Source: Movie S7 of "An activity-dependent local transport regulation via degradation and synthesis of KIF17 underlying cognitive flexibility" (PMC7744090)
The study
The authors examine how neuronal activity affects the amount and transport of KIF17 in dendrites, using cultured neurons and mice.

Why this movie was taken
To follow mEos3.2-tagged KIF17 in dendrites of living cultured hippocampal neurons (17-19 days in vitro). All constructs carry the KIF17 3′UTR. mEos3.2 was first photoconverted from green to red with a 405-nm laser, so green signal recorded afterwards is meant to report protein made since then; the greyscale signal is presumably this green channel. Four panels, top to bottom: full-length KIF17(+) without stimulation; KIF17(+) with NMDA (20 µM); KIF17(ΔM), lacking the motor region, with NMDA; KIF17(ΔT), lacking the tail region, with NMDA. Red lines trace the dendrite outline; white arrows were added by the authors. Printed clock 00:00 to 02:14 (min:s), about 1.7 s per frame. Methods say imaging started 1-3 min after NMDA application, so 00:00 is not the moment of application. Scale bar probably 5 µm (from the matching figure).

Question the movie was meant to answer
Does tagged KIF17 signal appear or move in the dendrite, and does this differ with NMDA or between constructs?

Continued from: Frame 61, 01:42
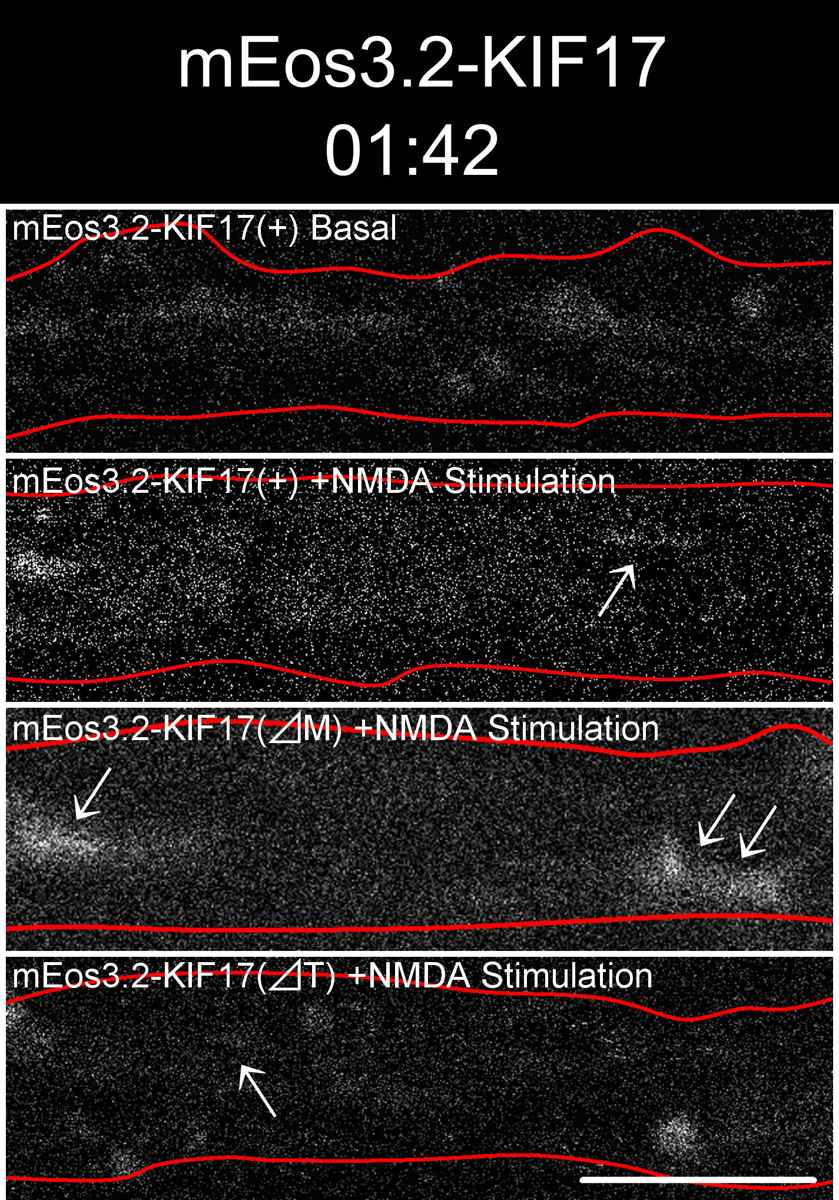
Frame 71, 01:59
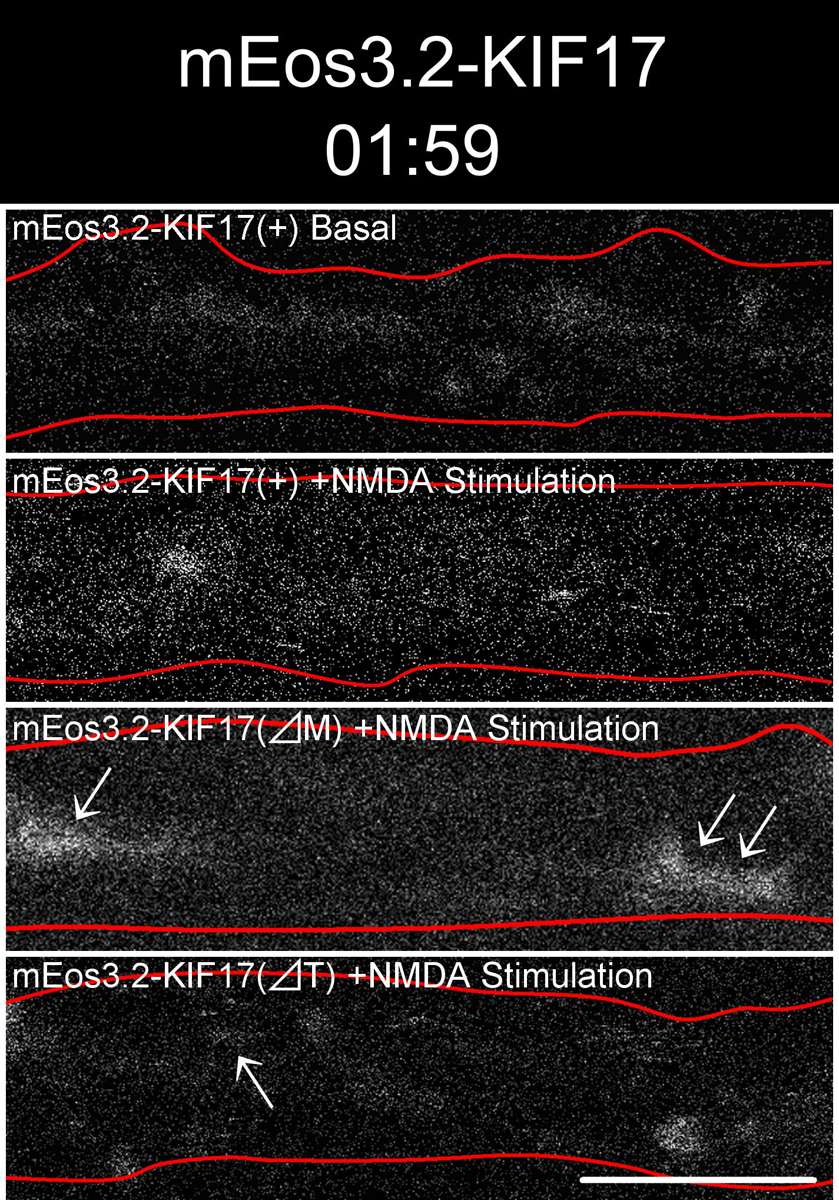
Under NMDA, full-length KIF17 now travels on a second carrier. The accumulation that entered at the dendrite's end moves inward as a compact cluster, about 3 µm if the bar is 5 µm. It advances at roughly 0.3 µm/s until 01:50, then slows to under 0.1 µm/s. This sustained movement makes my focus-change alternative for its appearance unlikely. The first carrier runs in the same direction without a clear pause, at about 0.26 µm/s until 01:54, and then slows, still faintly visible, close to the field's far end. Both probably use microtubules, but vertebrate dendrites contain microtubules of mixed polarity (PMC12718633), so shared direction alone does not show whether they head toward the tip or the soma.

Tail-less KIF17(ΔT) stops its outward run: its faint spot gains about 0.8 µm more by 01:47, hovers for some 10 s, and starts to slip back by 01:59, perhaps detached from its track or held by opposing motors. The main cluster stays in place but is dimmer, part of a gradual decline through the movie that its neighbouring clusters share, so bleaching is the simplest cause.

KIF17(ΔM) keeps its accumulations in place, again consistent with movement needing the motor. Unstimulated full-length clusters also stay anchored, so having a motor does not ensure movement.

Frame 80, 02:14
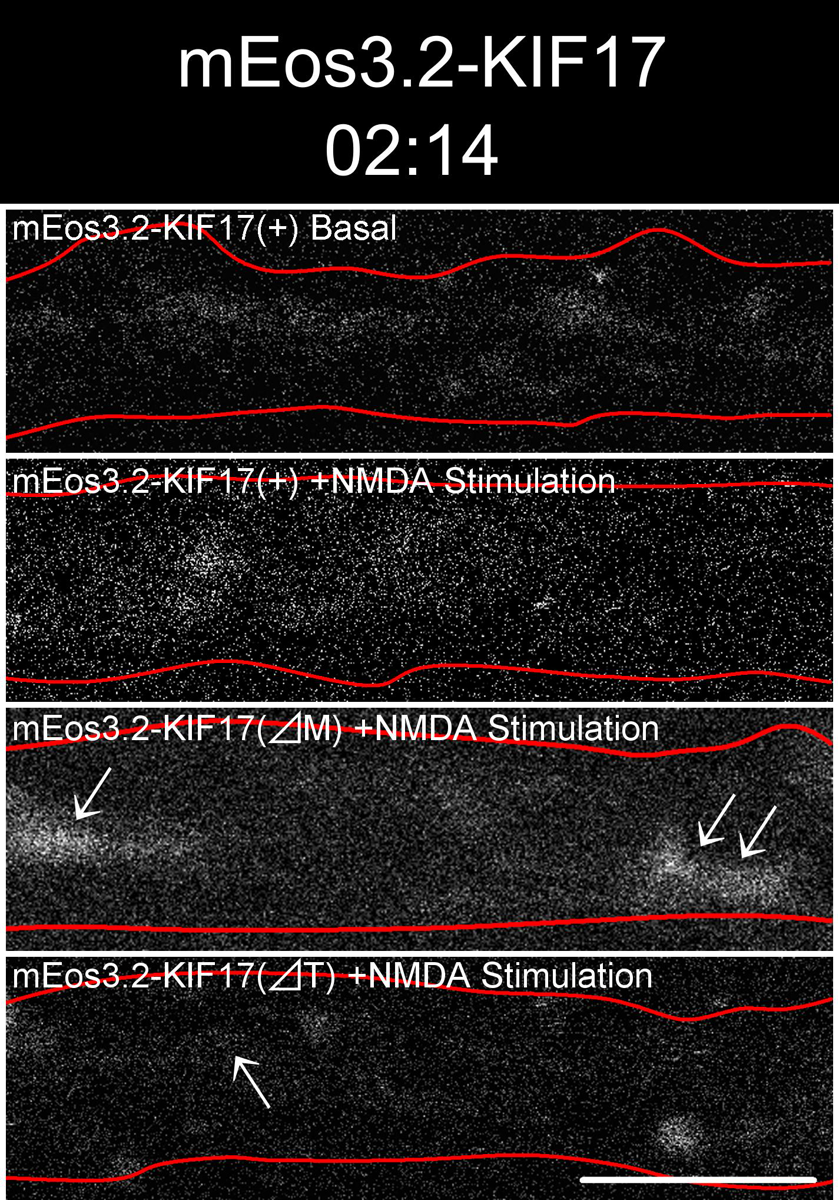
Full-length KIF17 under NMDA ends the movie nearly stalled. Its second carrier holds still until about 02:06, then creeps only about 0.7 µm further inward by 02:14 (if the bar is 5 µm) while its signal weakens and loosens. A carrier pausing as motors detach or oppose one another would explain this. The first carrier inches to the field's far end by about 02:05 and is lost there, probably leaving the view. A diffuse patch appears ahead of the second carrier by 02:09, but no track links them.

Tail-less KIF17(ΔT) is barely detectable. Its faint signal, like the authors' arrow, shifts back toward the main cluster by about 02:05, then outward again, suggesting local back-and-forth from opposing motors or loose tethering, though the spot is too dim to be sure. The main cluster stays fixed.

KIF17(ΔM) keeps its accumulations, and the compact mid-dendrite patch seen at 00:11-00:30 faintly returns from about 02:04 in the same place. Unstimulated clusters remain anchored, though they have lost a third to a half of their signal since the start.

Overall, directed runs appeared only in constructs retaining the motor, while accumulation needed neither domain individually. One dendrite per condition cannot show that NMDA triggers transport, nor separate new synthesis from redistribution.

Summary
KIF17 is a kinesin that walks along dendritic microtubules. Its motor domain steps, and its tail is known to bind cargo and help hold the idle motor inactive. For roughly the first 50 s, tagged KIF17 was mostly anchored or diffuse. Unstimulated full-length clusters stayed in place throughout, losing a third to a half of their signal, probably mostly by bleaching.

Under NMDA, a weak full-length carrier gathered from about 00:54. It then moved one way along the dendrite for about 12 µm (if the bar is 5 µm), alternating near-standstill with runs of up to nearly 0.5 µm/s, and reached the field's far end by about 02:05. A second entered from about 01:37, moved inward at roughly 0.3 µm/s, then slowed almost to a stop after 01:50. A stationary full-length spot appeared and vanished in place between about 00:56 and 01:16. Tail-less KIF17(ΔT) showed a small spot, about 2 µm from its fixed main cluster, that travelled from about 01:03 to 01:47, passed a stationary cluster, then hovered, moved back and forth and faded. Motorless KIF17(ΔM) strengthened accumulations in place from about 00:37; these persisted to 02:14, while mid-dendrite signal came and went.

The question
The movie answers this partly. Tagged KIF17 appears and moves under NMDA: full-length signal is diffuse at 00:00 and 00:34, forms a displaced streak at 01:18 and 01:42, and has a second carrier by 01:42 that lies further inward at 02:14. KIF17(ΔT) also moves (01:18 to 01:42). KIF17(ΔM) brightens without travelling, and unstimulated clusters stay put. Movement was therefore seen only with a motor domain, and accumulation needed neither domain individually. The still unstimulated dendrite does not show that movement needs NMDA: in Movie S1 of the same paper, full-length PA-GFP-KIF17 crosses a dendrite treated only with vehicle, in runs and pauses. With one dendrite per condition, no before-and-after NMDA comparison and weak signal, the NMDA effect remains unproven. New synthesis cannot be separated from redistribution of fluorescent protein, and because mEos3.2 matures slowly (many hours in bacteria, PMC12267110), newly fluorescent protein could have been translated well before photoconversion.

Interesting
1. Tail-less KIF17 travels about as fast as full-length protein, and both are well below the 1.3 µm/s of an active truncated motor in COS cells (PMC2749942). It may walk unrestrained, pair with endogenous KIF17 or ride another motor's vesicle. I am moderately sure it moves, unsure how. Imaging it in KIF17-null neurons with a GluN2B-vesicle marker, and testing a motor-dead version, would separate these.

2. Motorless KIF17 collects at particular sites. A compact mid-dendrite patch recurs in the same place (clear at 00:11-00:30, faint from about 02:04), while the streak and far patches brighten where faint signal already lay. Those sites could be membranes, spine bases or local synthesis hotspots. I am fairly sure of the brightening, less so of its cause: some sites fade as others rise, so focus may contribute. Z-stacks, FRAP, organelle markers and a translation inhibitor would test this.

3. Both full-length carriers move the same way and slow down at times, the second stalling from about 01:50. A shared microtubule track, obstacles or calcium-dependent release could explain this. Confidence is low with two carriers. Simultaneous calcium imaging, microtubule-polarity mapping and many dendrites would help.

